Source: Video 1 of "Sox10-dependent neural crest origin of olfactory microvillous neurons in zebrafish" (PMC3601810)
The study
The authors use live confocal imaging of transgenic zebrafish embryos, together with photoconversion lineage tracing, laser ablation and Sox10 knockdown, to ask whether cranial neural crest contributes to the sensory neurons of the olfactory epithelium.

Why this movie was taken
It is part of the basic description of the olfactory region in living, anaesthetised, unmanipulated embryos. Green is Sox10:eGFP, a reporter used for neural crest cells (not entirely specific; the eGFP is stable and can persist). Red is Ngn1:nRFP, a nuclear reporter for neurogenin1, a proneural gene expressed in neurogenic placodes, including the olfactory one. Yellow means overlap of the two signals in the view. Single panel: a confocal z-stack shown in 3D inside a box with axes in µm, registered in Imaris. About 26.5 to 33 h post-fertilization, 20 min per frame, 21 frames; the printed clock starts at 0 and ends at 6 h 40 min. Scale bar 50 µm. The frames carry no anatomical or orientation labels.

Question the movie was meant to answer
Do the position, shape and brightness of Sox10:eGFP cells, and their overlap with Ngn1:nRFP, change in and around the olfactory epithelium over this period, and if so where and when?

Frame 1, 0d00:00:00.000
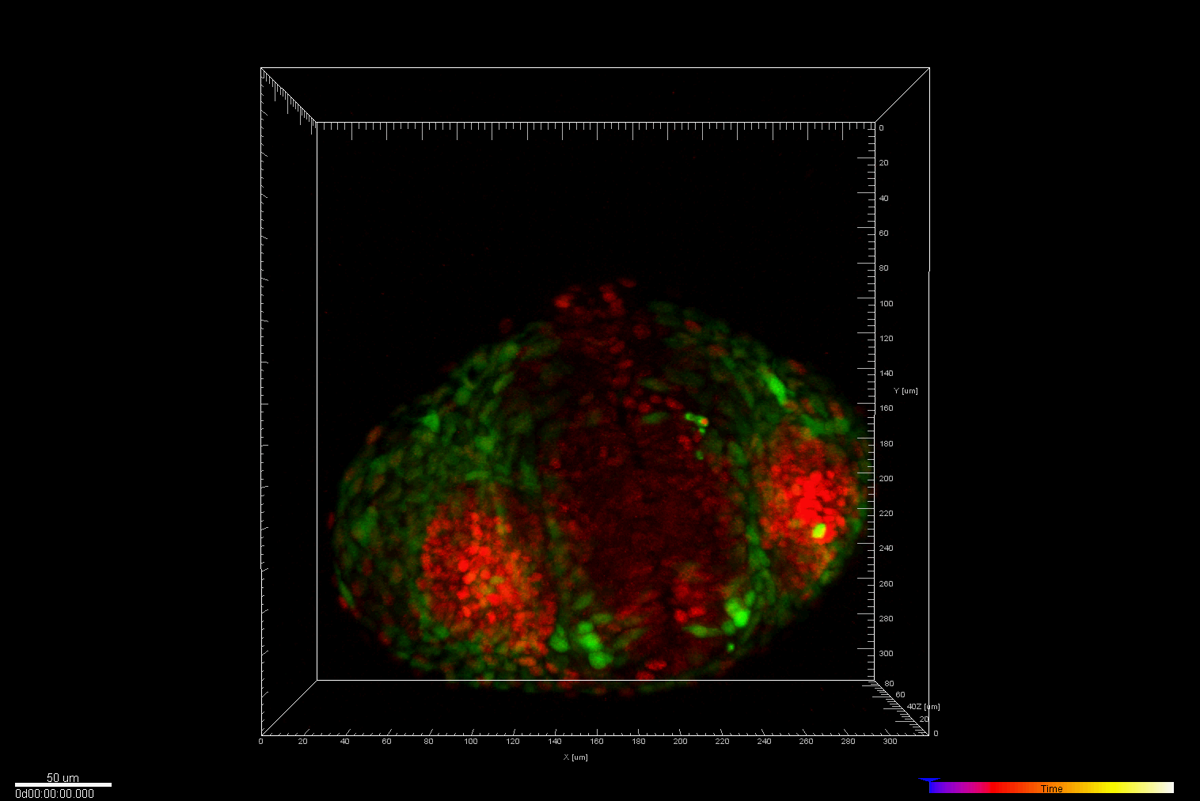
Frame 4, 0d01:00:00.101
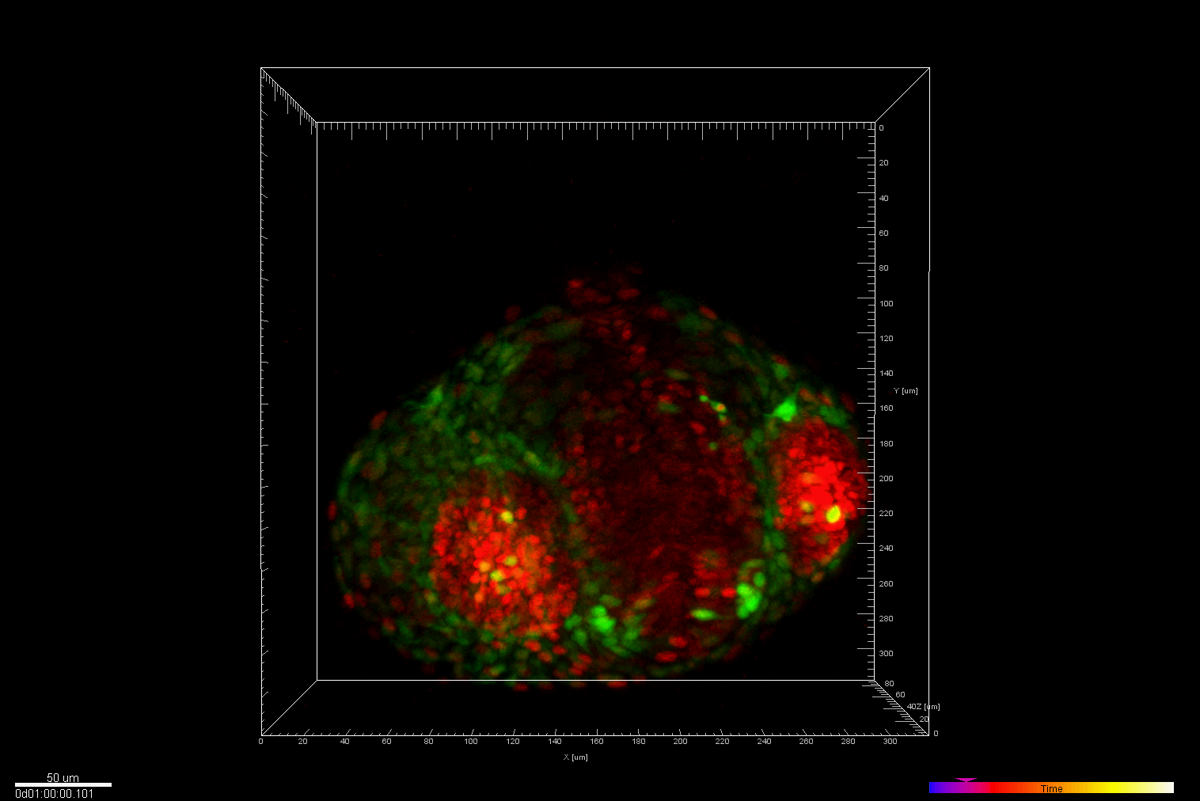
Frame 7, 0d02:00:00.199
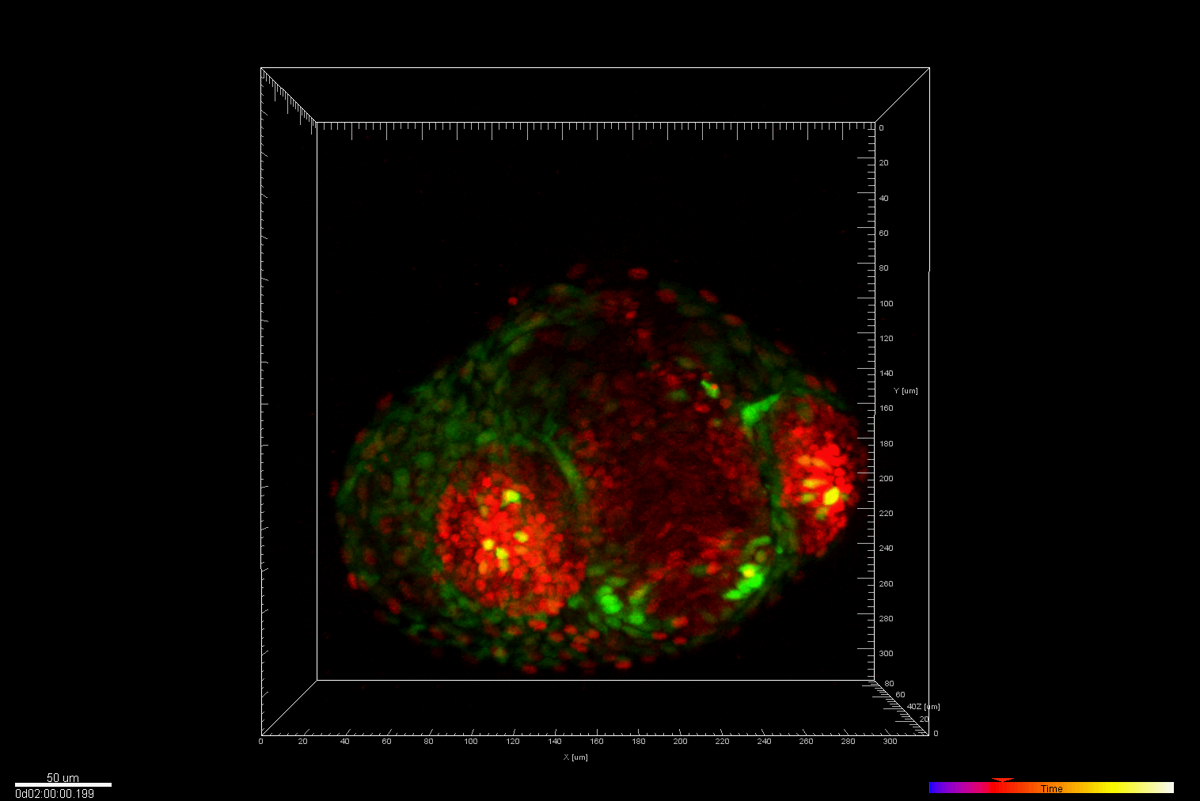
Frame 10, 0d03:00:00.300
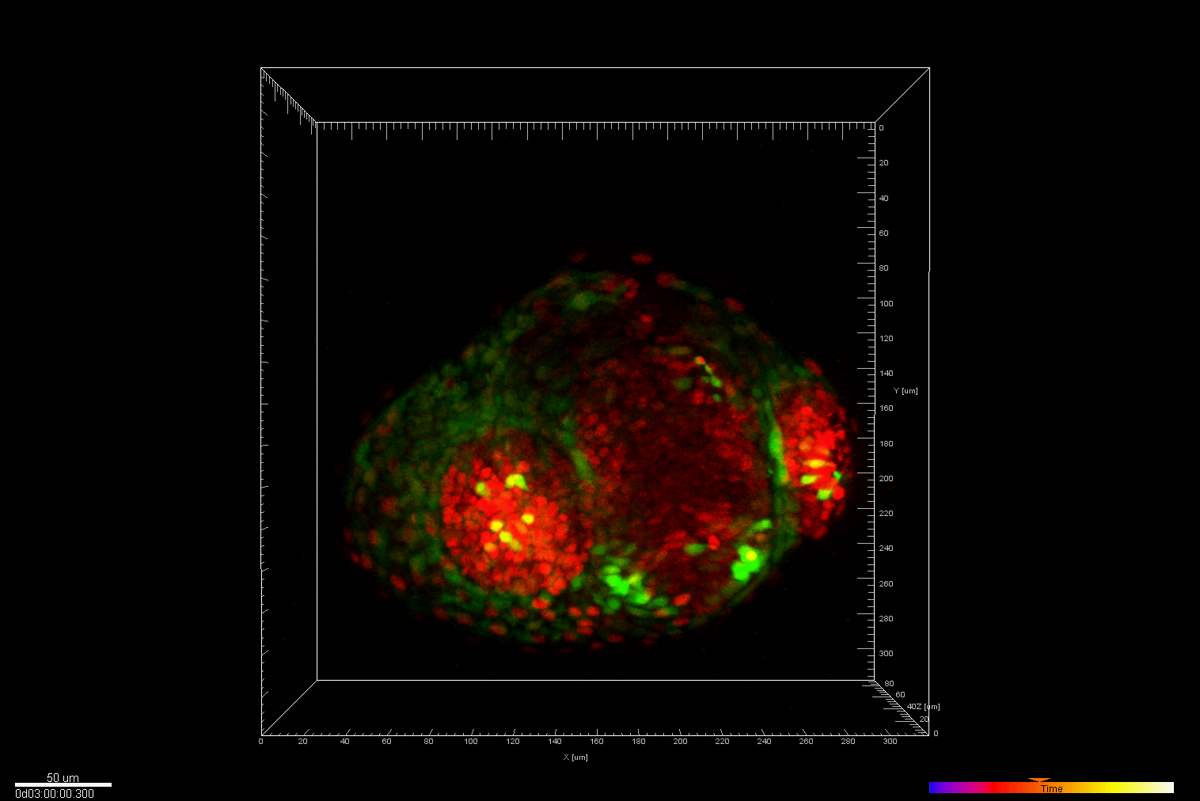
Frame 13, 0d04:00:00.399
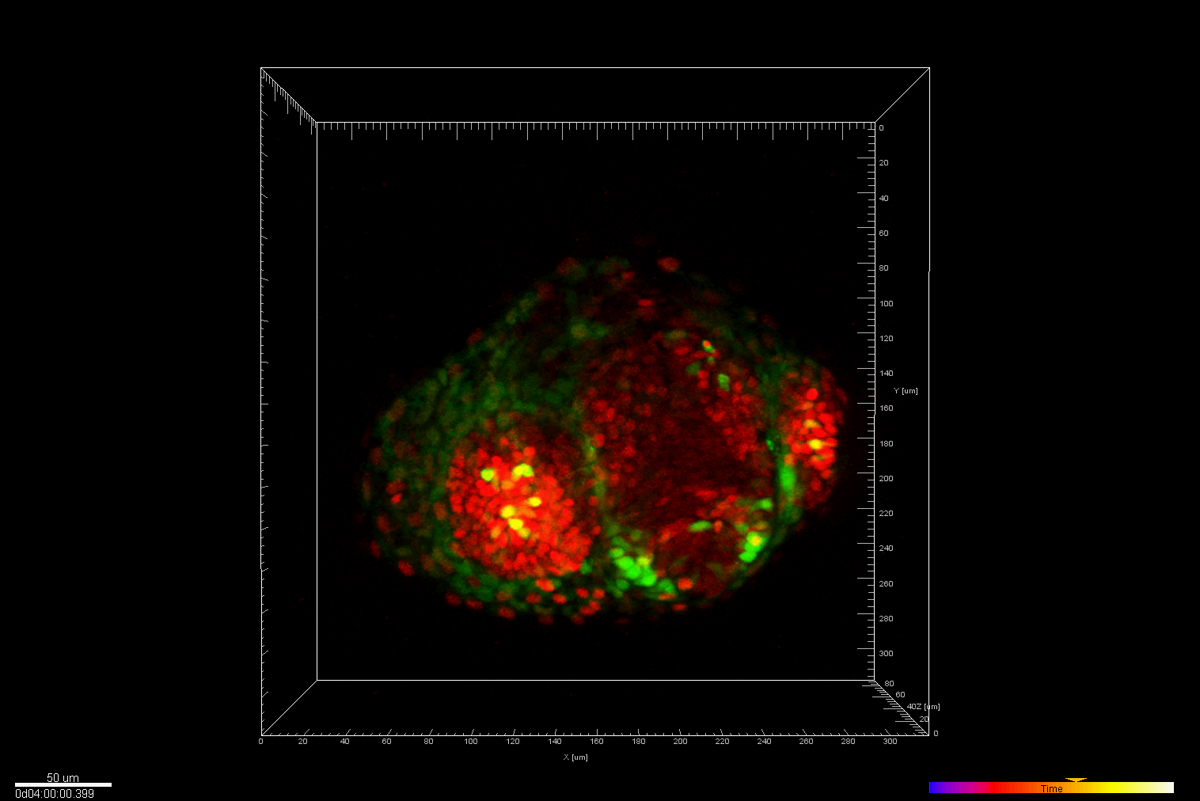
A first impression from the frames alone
Sox10:eGFP rises inside resident Ngn1:nRFP cells, with no visible entry. Frames: faint mixed-signal cells keep their places relative to neighbours and brighten at different times, reaching about a dozen by 4 h, and none is seen crossing the rim. The earlier notes put the gain at roughly threefold for eGFP against 1.3-fold for nRFP in two followed cells, with no rise in the surrounding placode. Known: stable eGFP can persist, and other work cited in the notes traced such cells to preplacodal ectoderm. Inference: the reporter switches on or accumulates locally, possibly as part of a sensory neuron programme. Earlier immigrants whose promoter activity is rising would look the same, so this constrains when entry could occur but not origin.

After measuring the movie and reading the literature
Future smell neurons light up in place
In one zebrafish embryo, seven followed cells inside the smell-organ tissue grew much brighter in a green reporter while shifting by about a cell's width or less; where those cells first came from is not shown by this movie.

Two things cannot be tested here: movement along the line of sight, and anything before the first frame. I also lack a known entering cell to show that my tracking would catch one.

Microvillous neurons of the zebrafish nose carry Sox10:eGFP, which the source paper read as neural crest entering the placode. The first reader saw something plainer: faint double-labelled cells brighten where they are.

The pixels agree. Seven of seven cells linked by hand in the right placode gained about 1.9- to 4.3-fold in green, at different times, while red in the same spots rose at most 1.5-fold. They shifted 1 to 9 µm against the red nuclei. In the left pit four of four unsaturated cells did the same. When red nuclei were linked automatically, 3 of 18 rose at least twofold to 100 or more, all at followed positions, and 15 did not. Rim green stayed level. One result pulls the other way: those 18 nuclei had a median green gain of 1.5-fold, mostly at very low levels, so tilt or depth may add a little. Video 2 is the same recording, so this is one embryo.

Where the cells are first detected matters. Six of nine (B-G) were 10 to 32 µm inside the green rim; A, H and I were only 4 to 6 µm from it. A lies on a green strand from the rim, and H moves about 8 µm inward while brightening. By appearance H is the cell arrowed in Fig 1 as ingressing, and it may truly be entering. I therefore keep the claim to B-G.

As to meaning, D and F were already strongly Ngn1-positive with green no brighter than the rim. That fits local reporter onset, but a dim recent immigrant would look the same. The movie says little about origin, as the first reader admitted.

The rise itself is in the source, which says eGFP and Sox10 protein increase together as cells ingress; photoconversion and ablation there favour crest. All its figures and figure supplements were opened; none plots this. The opposite view is also in print: Aguillon and colleagues backtracked 41 eGFP-positive cells to preplacodal ectoderm and called the expression ectopic. Sox10 antibody signal in Fig 4 sits awkwardly with that.

My judgement: real and resident for B-G, 0.88; placodal origin, about 0.7, leaning on the 2018 paper. What is left as new is a set of per-cell curves from a disputed movie. Tracking each cell back in single optical sections, with crest or placode photoconverted separately, would decide it.

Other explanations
1. Crest cells entered before or at first detection and then brightened (source reading). For: rim-level starting green; 3 of 9 cells first detected 4-6 µm from the rim; H moves about 8 µm inward; Figs 2 and 3. Against: 6 of 9 first detected 10-32 µm inside; no rim-to-interior track seen for B-G; 41-cell backtracking in PMC5749950. About 0.28.
2. Entry along the viewing axis. For: the right placode is seen face on. Against: the left pit, seen more from the side, also brightens within, but its lowest new cell appears near the surface green layer. Untested by depth; about 0.12, a form of rival 1.
3. Tilt or approach to the objective. For: head drifts, nRFP up to 1.5-fold, median green of 18 linked nuclei 1.5-fold. Against: 15 of 18 do not reach twofold and 100; rim flat. It probably adds some of the gain; under 0.05 as the main cause.
4. Bleed-through, scaling or clipping. Against: saturated-red nuclei stay at 24-44; whole-field green falls. About 0.02.
5. Slow eGFP maturation after earlier promoter activity: cannot be separated; it shifts onset earlier, not place.

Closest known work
PMC5749950 (Aguillon 2018, opened), the nearest. Same: Sox10:eGFP olfactory cells, live imaging 12-36 hpf. It backtracked 41 eGFP+ cells (7 epithelia, 4 embryos) to preplacodal ectoderm, supported it by photoconversion (4.6 of about 8 cells), and calls the eGFP an ectopic site of transgene expression. Left as new: only per-cell eGFP curves and displacements from Saxena's own movie.
PMC3601810 (source, opened): same rise, opposite origin.
PMC3608243 (Insight, opened): says sox10:GFP production rises once cells are in the epithelium, after entry.
PMC4240535 (Harden 2012): not in the open collection, not read.
PMC9746709, PMC3215936, PMC7952648: openings or abstracts only.

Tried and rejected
My first version also claimed the Fig 1 'ingressing' cell (H) as reporter onset in place: withdrawn, since H is first detected 4.2 µm from the rim and moves about 8 µm inward. Calling neighbours' green simply flat: narrowed, since linked nuclei have median fold 1.5. Positive control for movement: weak; loose rim links reach 12.6 µm and a bright medial cell seems to move farther, but its links are ambiguous. Video 2 as replication: same recording. Bleed-through and repeated frames: rejected. Counting double cells over time: uninformative (9-11 from frame 2). Depth tracking: impossible here.

